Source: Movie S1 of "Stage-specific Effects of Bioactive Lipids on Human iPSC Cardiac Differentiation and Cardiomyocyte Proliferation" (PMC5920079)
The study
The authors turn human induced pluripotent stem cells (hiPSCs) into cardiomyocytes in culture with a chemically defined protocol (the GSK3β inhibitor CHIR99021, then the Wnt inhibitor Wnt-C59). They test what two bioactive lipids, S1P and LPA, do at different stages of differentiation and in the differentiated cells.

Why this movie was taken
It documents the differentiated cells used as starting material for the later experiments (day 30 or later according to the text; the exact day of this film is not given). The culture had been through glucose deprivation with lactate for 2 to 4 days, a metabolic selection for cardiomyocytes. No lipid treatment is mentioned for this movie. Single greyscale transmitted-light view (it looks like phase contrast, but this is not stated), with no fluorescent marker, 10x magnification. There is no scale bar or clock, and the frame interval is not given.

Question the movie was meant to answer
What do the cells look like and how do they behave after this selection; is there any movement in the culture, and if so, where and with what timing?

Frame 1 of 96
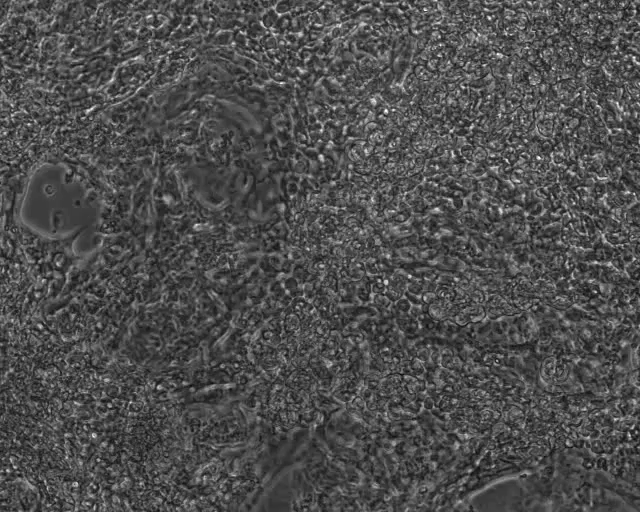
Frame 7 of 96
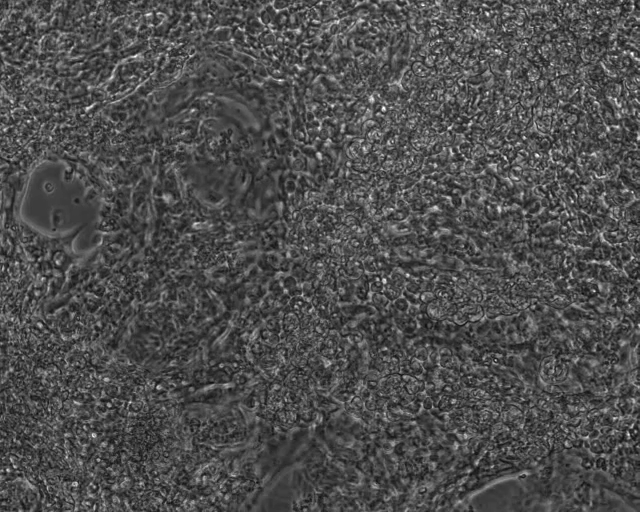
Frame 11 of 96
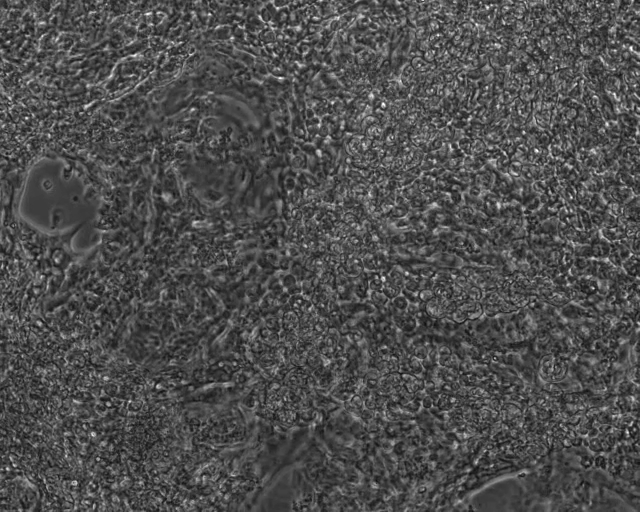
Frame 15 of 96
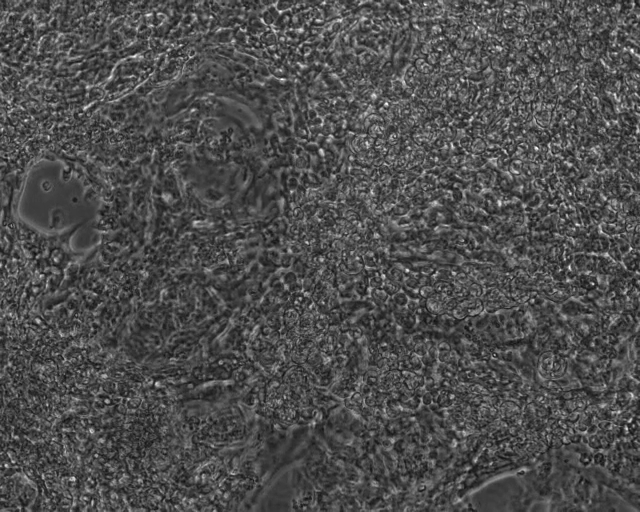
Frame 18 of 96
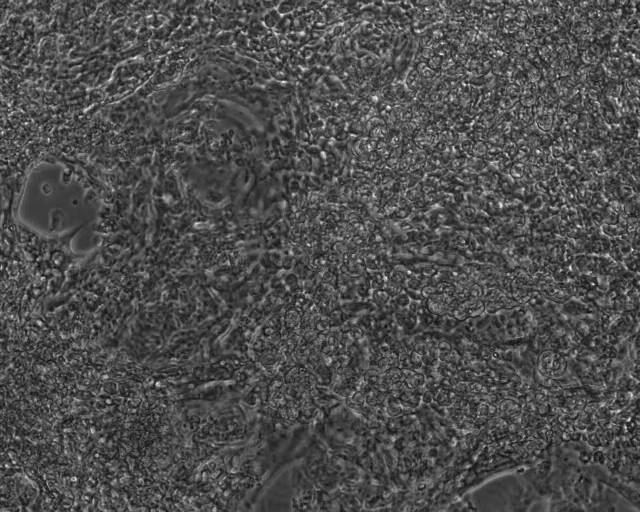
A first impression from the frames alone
The beat has an inverted shape: slow departure, fast return. Seen: in each cycle these cells leave their turning point gradually with rising speed, then come back in a few frames (about 13-18, 46-51, 79-84), and their local area falls about three times faster than it rises. Established: a contracting cardiomyocyte region normally leaves rest quickly and returns slowly. Inference: the position nearest to rest (frames 30, 63, 96) is probably not the relaxed state of these cells; they may be re-lengthening or stretched during the outward movement and contracting during the return. Alternatives are slow contraction beyond the border followed by abrupt recoil, or a film stored in reverse order, in which case the upward movement would be a normal quick pull and the sequence would run from the lower cells upward.

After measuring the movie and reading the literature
Sheet is stretched slowly, then contracts quickly
An apparently backwards heartbeat in one film is most likely a normal beat travelling down a sheet of heart muscle cells, in which each patch lengthens slowly and then shortens quickly; which cells actively contract was not tested.

Two things first. The test that would show which cells contract, calcium imaging or a local inhibitor, cannot be run on this film. And half of the observation does not hold: the cells do not return faster than they leave. In the named upper-right block they move out at up to 1.36 px per frame and back at up to 1.41, over 16 and 17 frames. Among 119 strongly strained tiles, return is clearly faster in 4 and slower in 82.

The area half does hold. In the same block, area drops from +3.7% to -2.5% in 10-11 frames and needs 22-23 frames to rise; the drop is about 3.5 times faster, in 3 of 3 beats. It is over 1.5 times faster in 118 of 119 strongly strained tiles, and in 154 of all 221. Synthetic symmetric motion was measured as symmetric.

Displacement tells where a patch is dragged; area tells whether it shortens. By area, this is the ordinary order for heart muscle: quick shortening, slow lengthening. It looks inverted only if frame 30 is taken as rest, yet area is still rising there in 115 of 119 tiles. The reader's inference that cells lengthen on the way out and contract on the return is the best supported, with the correction that shortening begins a median of 3 frames before the return.

The fall sweeps from top to bottom at about 94 px per frame. In 95 of 119 tiles lengthening speeds up before the fall, as pulling by upstream cells would do; in the named block this is weak. In a simple sheet model, an active travelling wave matched both area and displacement in 20 of 72 settings; passive tissue with normal or slow-on off-field contraction matched in none. The recoil model did reproduce the area asymmetry alone, so displacement is what counts against it. The upper-left whorl, which I first took as passively stretched in antiphase, is ambiguous.

Reversed storage cannot be excluded from the pixels, but would make nearly the whole strongly strained field lengthen fast and shorten slowly.

The paper uses the movie only to show beating purified cells; Fig. S3 plots no waveform, and Figs 1, 3, 4 and 5 hold no motion data. Travelling beats and suspected passive stretch in such sheets are published (PMC7511828), and the reference-frame problem is known (PMC5805275). What remains is one measured example, in one field and three beats.

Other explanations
1) Slow off-field contraction, then abrupt recoil of passive visible cells: about 10%. For: the model gives area fall/rise over 2.5 in 45 of 72 settings, so the area asymmetry alone cannot exclude it. Against: its out/back speed is 0.27-0.84 in all 72, while the named block measures about 0.97 and 82 of 119 tiles move out faster than back; it also needs a contraction filling about two thirds of the cycle. Other geometries were not modelled.
2) Film stored in reverse: about 7%. For: no clock; codec and detail measures gave no time arrow. Against: 118 of 119 tiles would then lengthen fast and shorten slowly, so essentially the whole purified field would have to be passive; a source below fits poorly because displacement grows toward the top (about 13 px against 6). Pixels cannot exclude it.
3) Tracking, focus or frame-timing artefact: about 3%. A two-frame brightness flicker of about 0.5% breaks at frames 13-16, 44-47 and 75-82, near the fast phase, which could hint at dropped frames and distort speeds. Against: three cycles agree to about 0.1 px, and a shared timing error cannot make area fall fast while displacement is symmetric or opposite in the same frames.

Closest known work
Nearest: PMC7511828 (opened, passages and the Results start). Spontaneous hiPSC-CM sheets by phase contrast with motion vectors and field potentials: excitation crosses the sheet, contraction and relaxation start in different places, averaged speed has fast and slow phases of contraction and relaxation, and the authors suggest a central region may be passively stretched. Same: unmarked sheet, travelling beat, mutual stretching. Differs: velocity and electrodes; no local area curve in what I read. Left as new: only the measured local area sawtooth in this one film and its dissociation from displacement.
PMC5805275 MUSCLEMOTION (opened at passages): motion measured against a reference frame; near-sinusoidal beating complicates the baseline. Same pitfall, no local strain.
PMC8828044 (opened at passages): asymmetrically paced engineered heart tissue with early and late ends; mechanical dyssynchrony not detected. Differs: 3D, paced.
PMC6224482 (abstract in search only): marker-free deformation tracking in beating hearts.

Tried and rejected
Displacement as the sign of contraction: rejected, its asymmetry varies by region. The upper-left whorl as a passive control stretched in antiphase: withdrawn. Area asymmetry alone as proof of active shortening: withdrawn, because a slow-on recoil model also gives it. Time arrow from compression or fine detail: nothing usable, and no positive control for it. Wave speed in physical units: no scale or frame interval. Five literature searches of open abstracts found no exact match (a sixth, 17, was on software).

